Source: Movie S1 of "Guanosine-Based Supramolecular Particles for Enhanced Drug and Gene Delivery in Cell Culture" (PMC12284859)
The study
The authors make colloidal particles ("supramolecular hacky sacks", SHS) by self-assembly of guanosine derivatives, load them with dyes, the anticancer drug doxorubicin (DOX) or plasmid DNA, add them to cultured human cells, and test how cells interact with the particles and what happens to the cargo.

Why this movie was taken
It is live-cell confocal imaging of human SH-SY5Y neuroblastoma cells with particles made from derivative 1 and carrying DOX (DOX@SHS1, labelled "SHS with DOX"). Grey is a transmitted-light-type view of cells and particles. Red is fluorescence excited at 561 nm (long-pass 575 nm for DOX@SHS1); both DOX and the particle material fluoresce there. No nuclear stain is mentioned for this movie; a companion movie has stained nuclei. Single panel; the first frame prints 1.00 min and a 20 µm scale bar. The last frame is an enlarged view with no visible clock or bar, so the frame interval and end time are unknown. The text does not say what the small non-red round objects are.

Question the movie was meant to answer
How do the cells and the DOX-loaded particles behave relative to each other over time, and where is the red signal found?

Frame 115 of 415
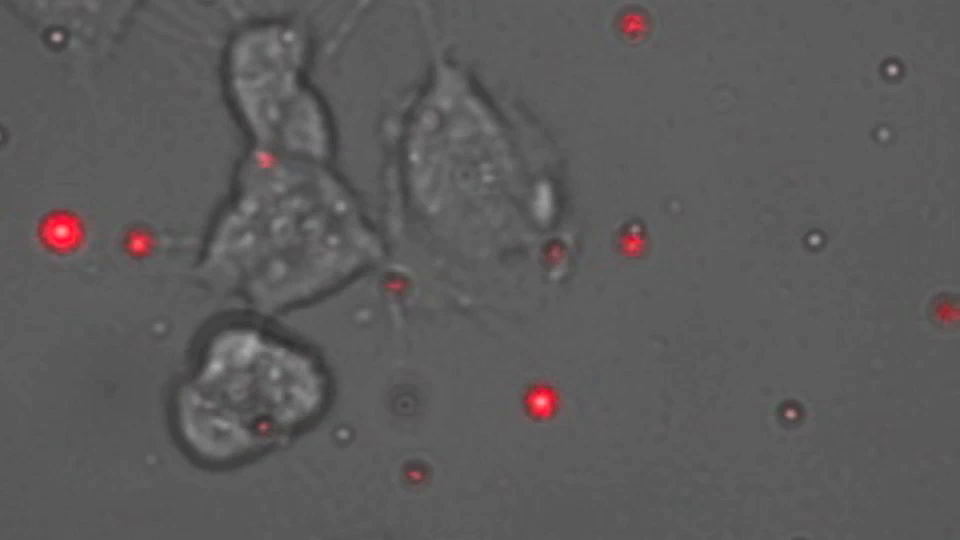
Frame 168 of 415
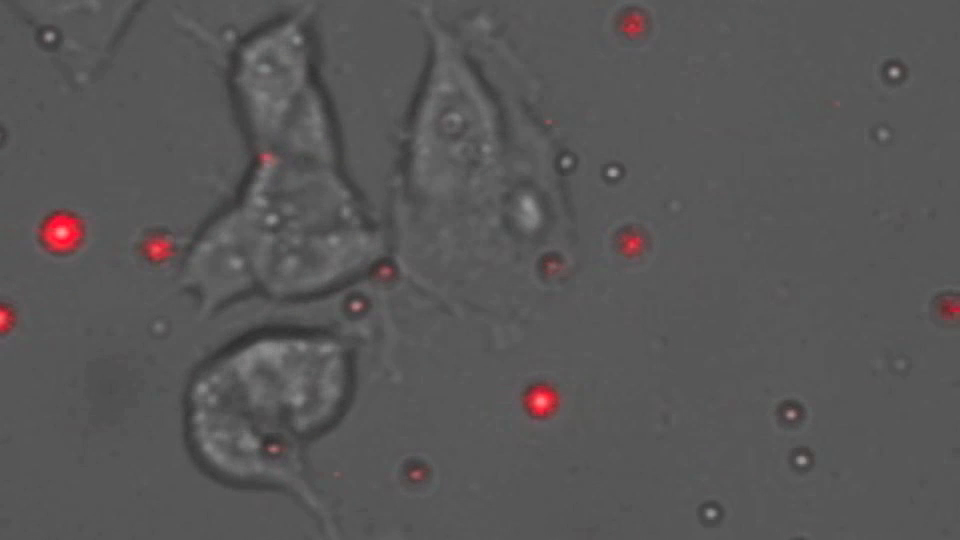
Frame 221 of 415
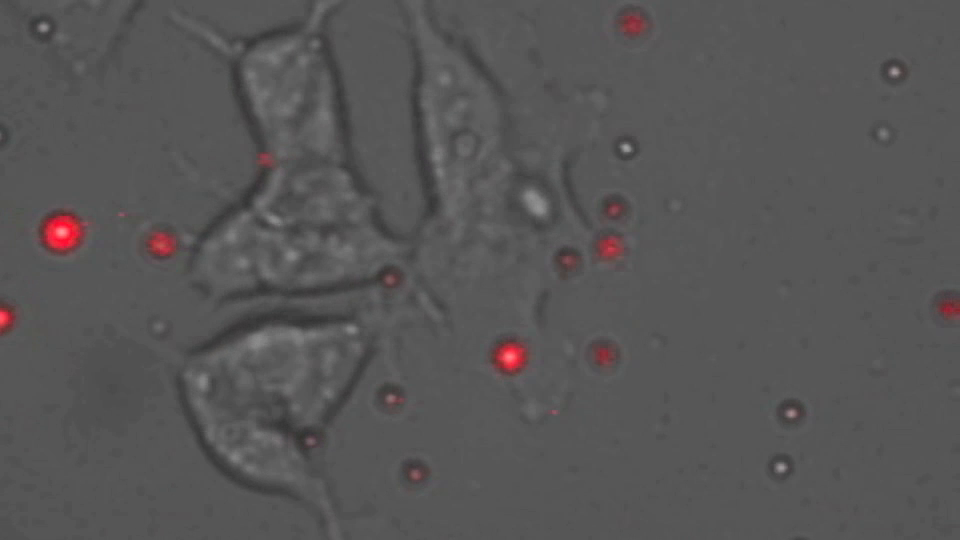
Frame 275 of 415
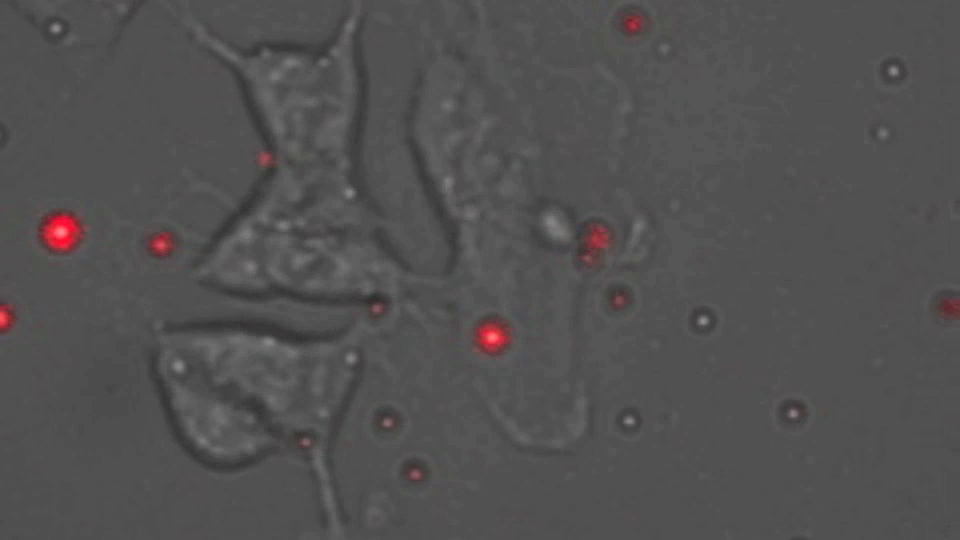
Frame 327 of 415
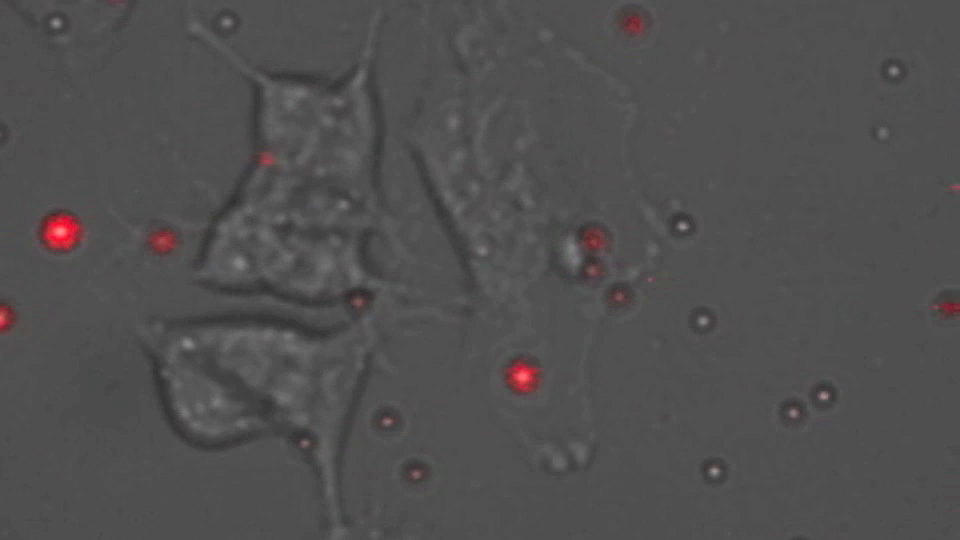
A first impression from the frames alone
Two neighbouring DOX@SHS1 particles move in opposite directions in the same cell region. Seen: the middle particle has lain at or inside this cell's outer margin since about frame 83. From about frame 213 to 261 it moves outward with the refractile body, at a nearly constant spacing. Over the same frames the upper particle, only just reached by a ruffle, moves inward until the two meet. The notes describe this only as convergence. Known: surface-bound cargo on lamellae is often carried rearward by actin flow, while internal contents follow the cell body. Inference: the two particles may be in different states, the newcomer on the surface and the earlier one under or inside the cell. This is one of the better hints of uptake in the movie, but one plane cannot prove it.

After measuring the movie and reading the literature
Two drug particles converge on one cell
For about twenty minutes a newly caught drug particle was drawn inward while one caught earlier moved outward with the advancing cell, but the newcomer later moved outward too, so the opposite directions do not show that one was inside and the other outside.

What cannot be tested comes first: this cell has no z-stack, membrane dye, actin marker or outside quencher, so no one can say from this movie which particle is inside.

The movement itself is real, in 1 pair on 1 cell. The upper particle had sat still for about 39 minutes. After a ruffle reached it, it moved inward at about 0.25 µm/min while the middle particle moved outward at about 0.26 µm/min; their spacing fell from 11.6 to 3.7 µm between roughly 48 and 67 minutes. Stationary particles in the same images did not drift.

The claim that the middle particle travels with the refractile body holds only in that window, where their steps correlate (0.78 and 0.72). Earlier, the body made an excursion of about 4 µm that the particle did not follow, and later the gap closed to about 4 µm. Correlation is near zero before and weak after. The outward agreement rests mostly on one shared step at 51-55 minutes.

Direction is also a poor label for inside and outside. The upper particle and a bright one caught below, 2 of 4 tracked on this cell, moved more than 6 µm inward and then 5 to 8 µm outward. Against a general rule, the middle particle had no clear inward phase and a fourth shifted only 1-2 µm. The middle particle's missing inward phase also suits the first reader's idea, which remains possible at about 15%. Halo and brightness do not help: the upper particle loses red signal as fast as one off the cell.

The best reading is ordinary mechanics of a spreading cell: the outer sheet draws fresh cargo inward while the body margin advances outward, so cargo in the two zones meets. That is inference. Rearward carriage of surface-bound beads and viruses is known, as is an outward-advancing inner zone, but the speed here averages about a tenth of the bead speed. The near-simultaneous steps also fit local contraction.

The paper shows this cell in Figures 4A and S18 and describes capture, without the opposed movement in the passages read. Figure S17, cited with it, shows free drug after 12 hours. The companion movie repeats capture but not convergence (0 of 1). What remains new is a single example of a known kind.

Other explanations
1. M internal or beneath the cell, U on the surface (first reader's inference): about 15%. For: M moves with R in the window (0.78/0.72), M lacks the inward phase seen in U and L, and M lay at the cell for about 30 min first. Against: M did not follow R's roughly 4 µm excursion at about 20-47 min; spacing to R is not kept; U and L also end up moving outward. Halo and brightness are uninformative: M's transmitted halo hardly changes, and U's red loss (165 to 81) matches an off-cell particle (162 to 76). These cannot exclude internalization.

2. Both on the surface, drawn together by contraction of the lamella: about 13%. For: near-simultaneous steps in frames 213-224. Against: M-U step correlation in x is -0.09.

3. Drift, focus, splice or identity swap: under 2%. Stationary references are flat; the two spots remain distinguishable by eye through contact. Detections merged in frames 264 and 275 and were dropped.

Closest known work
Nearest: PMC5299216 (opened). Beads bound at the lamellipodial edge are carried rearward on the surface, 46.6±23.3 nm/s (about 2.8 µm/min), slowing in the lamellum. Same: inward carriage of edge-bound cargo. Differs: fibroblasts, 1 µm trapped beads; U averaged about ten times slower (0.25 µm/min; 0.70 at its fastest), so the actin link is an analogy.

PMC12284859 (source, opened): same cell and capture; no opposed motion.
PMC2518865 (opened): HPV on protrusions, 2.2±0.8 µm/min, proven outside by acid quenching and electron microscopy, the test missing here.
PMC2535565 (opened): fast and slow inward actin flow zones whose boundary advances outward; no particles.
PMC2777510 (opened): review of virus drifts and confinement on cell surfaces.
PMC12936205 (abstract opening only): inward and outward receptor clusters at one lymphocyte synapse.

Left as new: one example of two captured drug particles on one cell moving in opposite directions and one later reversing. 9 searches found no such pair; absence from this search is weak evidence.

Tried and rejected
Stage drift (references flat). Counting repeated frames as data. Using the full-field segment as a replicate: same recording. First tracker fused U and M after 264; replaced. First N track lost the particle (39 of 58); redone (53 of 58). Body-margin detection is unreliable before 219 and at isolated frames, so its fitted slope over 204-261 (0.04 µm/min) was not used. Red loss and halo as uptake proxies. Particles on neighbouring cells: none gives a second convergence; one at the left cell moved about 20 px early then stayed, one at its right corner moved about 64 px left, one stayed within about 4 px in x at the sampled frames. Movie S2: not opposed.

